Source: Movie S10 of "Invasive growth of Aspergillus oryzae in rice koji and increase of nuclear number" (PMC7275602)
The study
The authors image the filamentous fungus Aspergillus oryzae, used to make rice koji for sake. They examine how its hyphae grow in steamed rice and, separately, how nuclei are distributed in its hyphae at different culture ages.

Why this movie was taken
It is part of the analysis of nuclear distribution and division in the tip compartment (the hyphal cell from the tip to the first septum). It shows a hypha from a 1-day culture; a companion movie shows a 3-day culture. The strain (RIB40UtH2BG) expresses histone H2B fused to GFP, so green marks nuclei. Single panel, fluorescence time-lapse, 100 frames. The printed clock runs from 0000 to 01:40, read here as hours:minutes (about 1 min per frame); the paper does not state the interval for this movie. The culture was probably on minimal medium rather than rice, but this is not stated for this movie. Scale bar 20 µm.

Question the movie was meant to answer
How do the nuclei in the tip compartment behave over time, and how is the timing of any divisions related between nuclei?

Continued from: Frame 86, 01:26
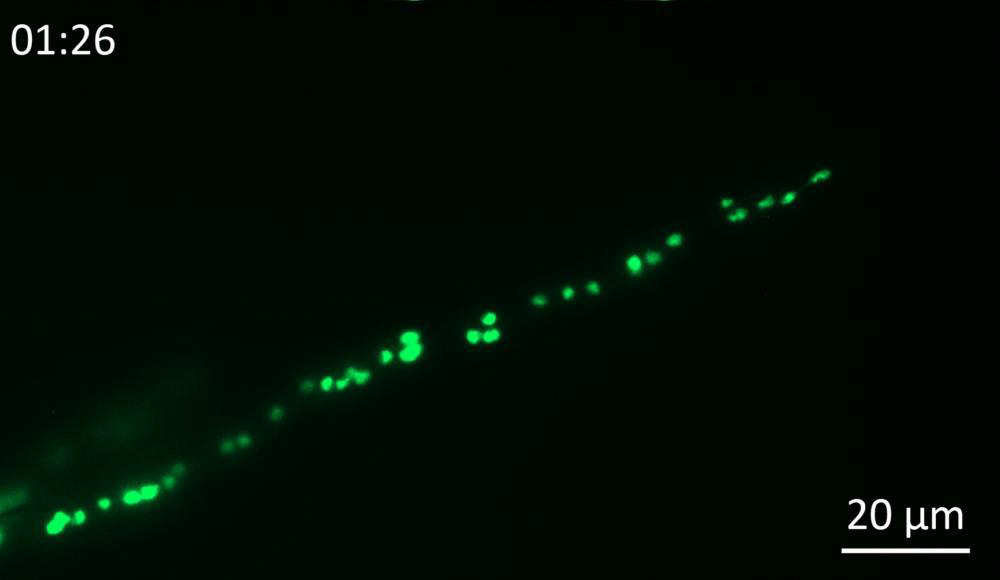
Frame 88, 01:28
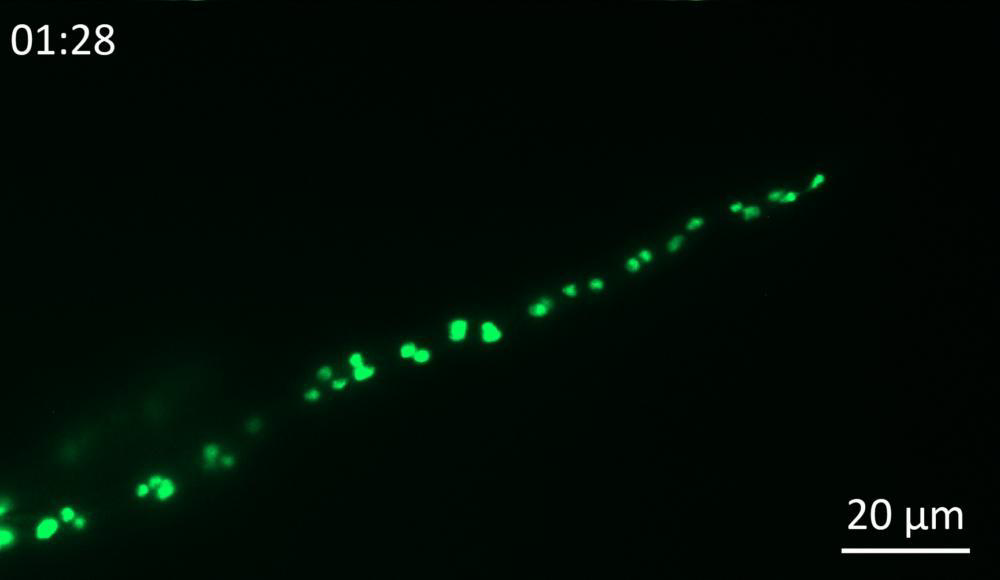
The compartment stays in interphase and refills the gaps left by its last regrouping by moving individual nuclei. Behind the front group, a bright nucleus in the trailing trio opens into two dimmer ones by 01:27, while the trio's leading member advances about 4-5 µm. Together they narrow the 10 µm gap. The dimming and the prompt appearance of two ordinary interphase nuclei favour unstacking over division. The leader makes no net advance, its drawn-out tail pointing back toward its followers.

In the middle, the dense cluster stretches along the axis by 01:27, then separates into a pair and a body ahead of it. The separate trio now appears as one lobed, bright body. About six nuclei could account for all three, given overlap, so no doubling is evident. Early condensation remains possible, but similar masses have unpacked before.

Farther back, several nuclei seem to advance about 4-6 µm in two minutes while the front stays still, which again fits local motor pulling; flow could contribute. No second mitotic wave is visible.

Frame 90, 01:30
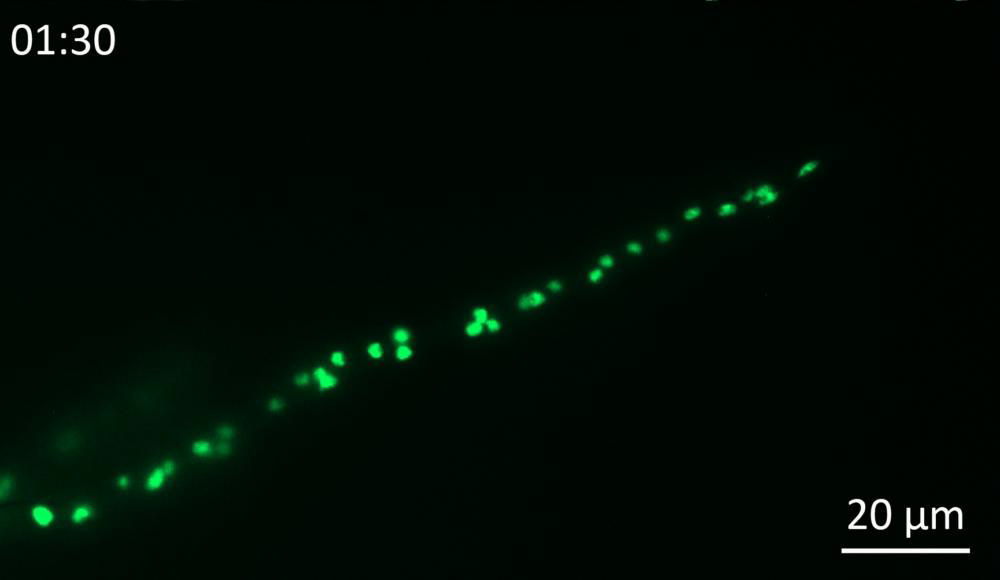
The compartment is still in interphase, and the middle bodies resolve into six ordinary nuclei, matching the earlier estimate and arguing against early condensation. By 01:29 the lobed body opens into three, probably joined by one nucleus from the body behind. The nucleus left behind retreats about 6-7 µm in the next minute and stops beside a member of the former pair, lying across the hypha from it. The six then form two trios, about 10 µm apart. Partners again change without a gain in number.

The leader appears to slip back about 1.5 µm after 01:29, but the whole file shifts sideways and slightly rearward with it, so this is mostly displacement of the hypha or stage. The middle nucleus's retreat is several times larger, so it is probably real transport, consistent with motor pulling. Relative to the leader, its followers bunch up and fall behind, widening that gap from about 5 to 7-8 µm.

More than an hour after the first wave, no second one is visible.

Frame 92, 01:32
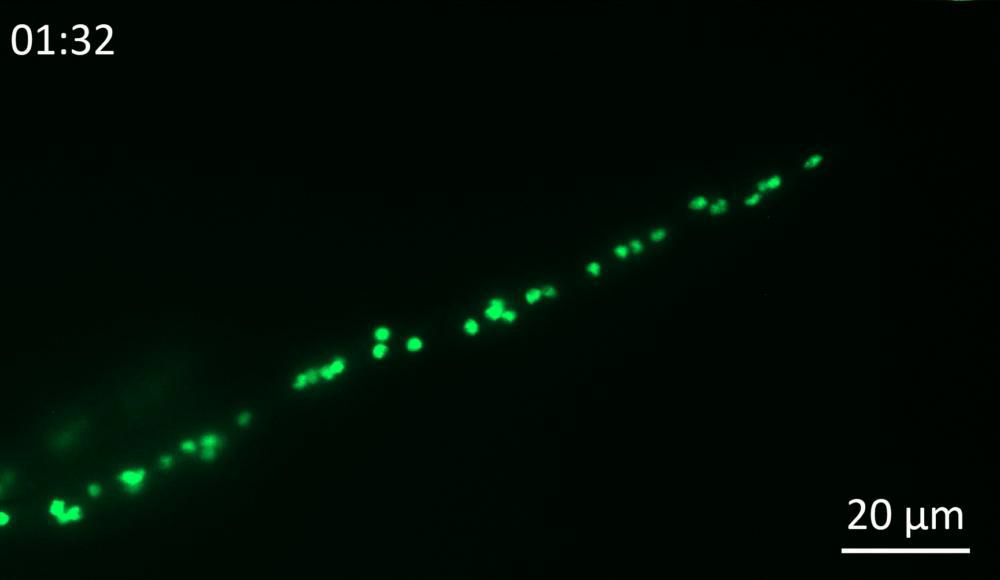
The compartment remains in interphase, and its nuclei change partners without increasing in number. Behind the front file, a group of three briefly shrinks to one bright body at 01:31 as the trio behind it gains a fourth member. By 01:32 that body has opened into two, so six nuclei probably remain six, with one slipping back and two stacking for about a minute.

In the next trio, the pair lying across the hypha also comes apart: one member drops back about 3 µm to lie beside the third nucleus, while the other ends about 2 µm ahead. Farther back, the clump straightens into a file of four as the dim nucleus behind it retreats about 5 µm, opening a gap. Such opposite, local movements still favour motor pulling over one-way flow.

The leader's roughly 1.5 µm advance only reverses its last apparent retreat, so it could be displacement of the hypha. The crowded nuclei behind it spread into a looser trio, with no sign of a second mitotic wave.

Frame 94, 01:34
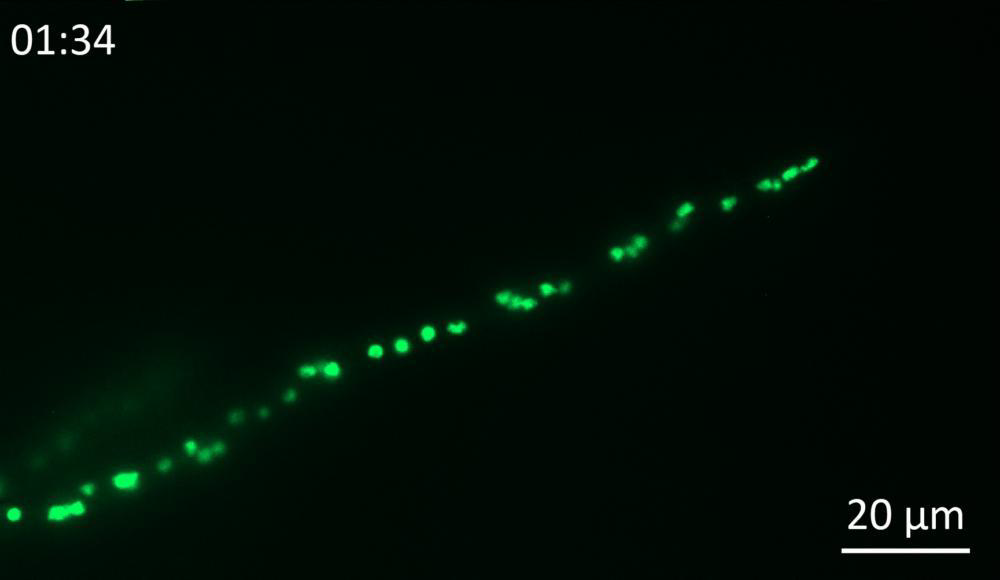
The compartment stays in interphase and again evens out its spacing, with nuclei closing gaps from both sides and no gain in number. In the middle, the pair lying across the hypha turns into line and separates by about 4 µm, mostly after 01:33. Meanwhile the nucleus ahead of them drops back about 3 µm, leaving its own group to join their file. It ends two-lobed, which could mean a stretched nucleus, two overlapping ones or, less likely, an early division. The gap behind the middle fills too, as dim nuclei come forward and one member of the compacting file drops back.

Nearer the tip, two neighbours part: one advances about 1.5 µm while the other retreats about 2 µm, meeting a nucleus that moves up about 3 µm. The leader hardly moves as its followers catch up into a close file. These opposite, local movements again favour motor pulling. The bright middle nuclei show no paired figures, and whichever nuclei have occupied that stretch have looked bright throughout, probably from focus, so a second mitosis is not evident.

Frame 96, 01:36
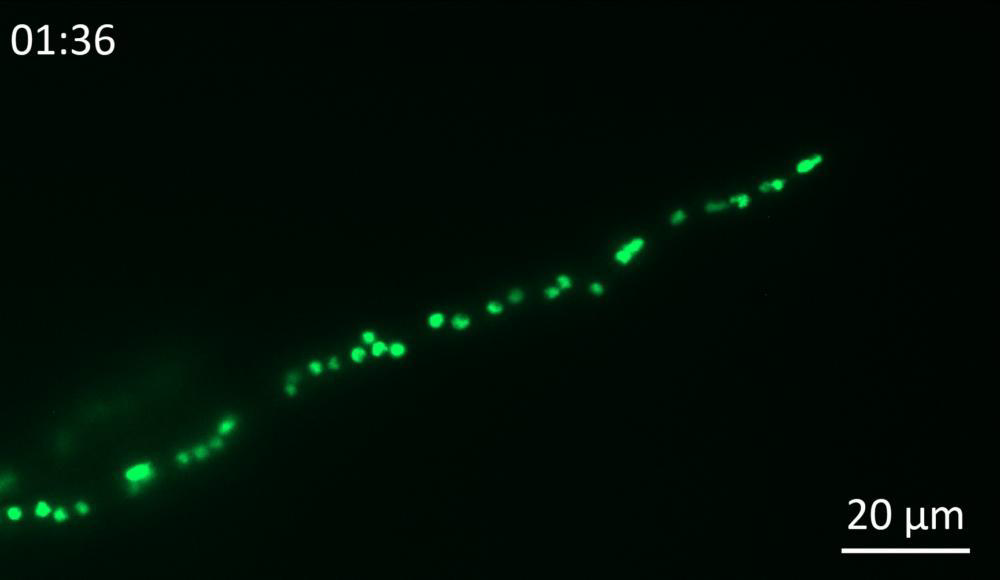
The compartment stays in interphase, and its nuclei spread and repack without a clear gain in number. In the middle, the two-lobed nucleus becomes one rounder, mottled body by 01:36, with no daughter beside it. This favours a stretched nucleus over an early division. Behind it, the bright body of the rear pair seems to open into two by 01:35. They come up behind two nuclei that hardly move, making a cluster of four, so this cluster probably formed by unstacking and encounter.

The five nuclei ahead show opposing movement best: their file lengthens from about 10 to 16 µm as the front one advances roughly 5 µm and the rearmost slips back about 1.5 µm. Farther back, a dim nucleus advances about 4 µm while those behind retreat slightly, opening a gap of about 10 µm. Local motor pulling remains likeliest.

At the tip, the second nucleus catches up with the almost stationary leader. About 75 minutes after the first wave began, no second is visible.

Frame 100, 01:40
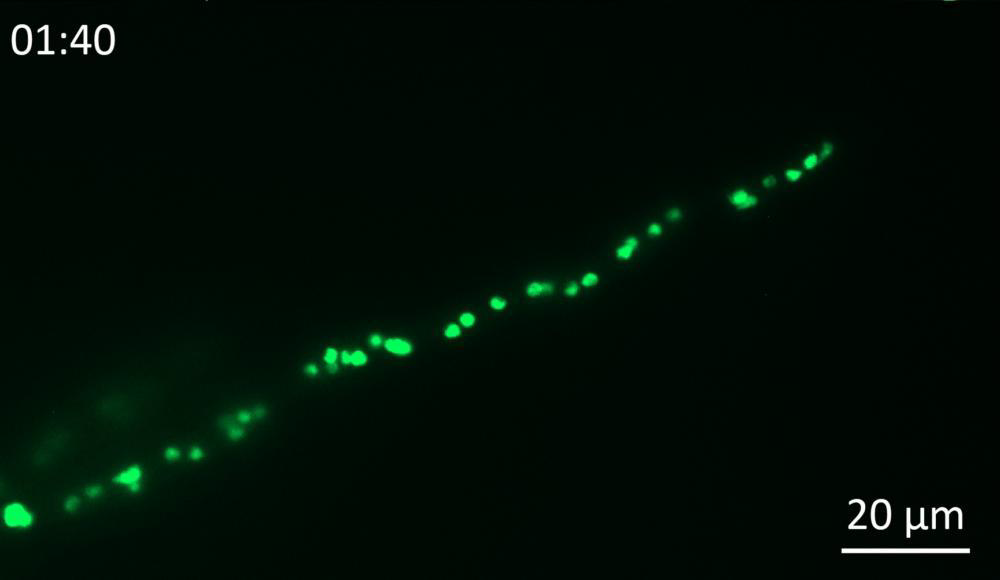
The compartment ends the movie still in interphase, spreading nuclei near the tip while others regroup behind. The elongated leader resolves by 01:39 into a thin front nucleus and a close companion, which favours unstacking over division. A follower moves up about 3 µm to join them, while another stays and two more bunch behind it.

In the middle, two bright nuclei lie across the hypha at 01:38, then realign with their order apparently reversed, again suggesting that nuclei overtake individually. The cluster behind them makes a large, bright body by 01:39 that lengthens by 01:40; about eight nuclei still account for this stretch, so overlap is likelier than mitosis. Dim nuclei farther back advance about 5 µm. The dense mass at the rear forms too late to exclude condensation.

Overall, one coordinated, rear-to-tip mitotic wave doubled the nuclei, followed by over 70 minutes without a visible second wave, while transport continually redistributed them, probably by motors.

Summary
The tip compartment is a shared cytoplasm in which many nuclei follow a growing apex, keep their number in step with hyphal length and are continually redistributed. It began with roughly fifteen interphase nuclei over about 80 µm. From about 20 to 28 min, chromatin condensed and paired figures appeared first near the rear and last at the tip. By 39 min about 30 nuclei were present, rounded and often hollow, as expected after return to interphase. Nuclei then gathered, parted, slipped back and overtook one another until 01:40, without a visible second wave. These opposite, local movements favour motors on microtubules over one-way flow, but neither was labelled. The foremost position advanced about 44 µm along the hypha by 57 min, but only about 11-12 µm more by 01:40, while the whole hypha also shifted sideways by about 6 µm. Different nuclei held this position: a follower took the lead at 17-20 min and another after 01:10.

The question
The nuclei divided nearly together, as a wave from rear to tip lasting about 6 minutes (roughly 13 µm/min), rather than independently or at one instant. Anaphase figures appeared near the rear at 22 min, in the middle by 24-26 and at the front by 27-28; the doubled count at 39 supports this. In the companion 3-day hypha, condensed nuclei separate along the visible length within about two minutes, so coordination is also seen there. Between divisions, nuclei moved individually and regrouped (57 to 01:40). The movie answers the timing question clearly for one wave, but only partly overall. It shows a single round, overlap makes counts approximate, some nuclei may have been missed, and no septum is visible, so the compartment's rear limit is unknown. It also cannot identify the synchronizing signal.

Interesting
1. The front nucleus nearly stopped at 22-26 min, as mitosis approached it, and in *A. oryzae* cytoplasmic microtubules disappear briefly around spindle formation (PMC11178776). A link is only a guess: the front stalled just as long before mitosis (2-8 and 11-18 min), and moved about 4 µm at 26-28 as its nucleus divided. Imaging tubulin together with H2B and an apex marker, over several waves, would test this and show whether growth also paused.

2. Front nuclei were often thin and drawn out, while many middle nuclei were round (57, 01:12, 01:30). Stronger pulling near the tip could stretch them. I am moderately sure of the shape difference, but not of brightness: the same middle stretch stayed bright and the same stretch behind it dim as nuclei passed through, so focus or geometry probably sets it. Three-dimensional imaging with DNA and nuclear-envelope markers, and dynein inhibition, would test it.

3. Nuclear spacing was roughly 5 µm per nucleus at the start, 3.5 µm after the wave (39) and 4 µm at the end. Nuclear number scales with cell volume in *A. oryzae* (PMC12456952), so mitosis may be gated by cytoplasmic volume per nucleus. I have low confidence, because nuclei enter from the rear and counts overlap. Tracking several waves in hyphae growing at different rates would test it.

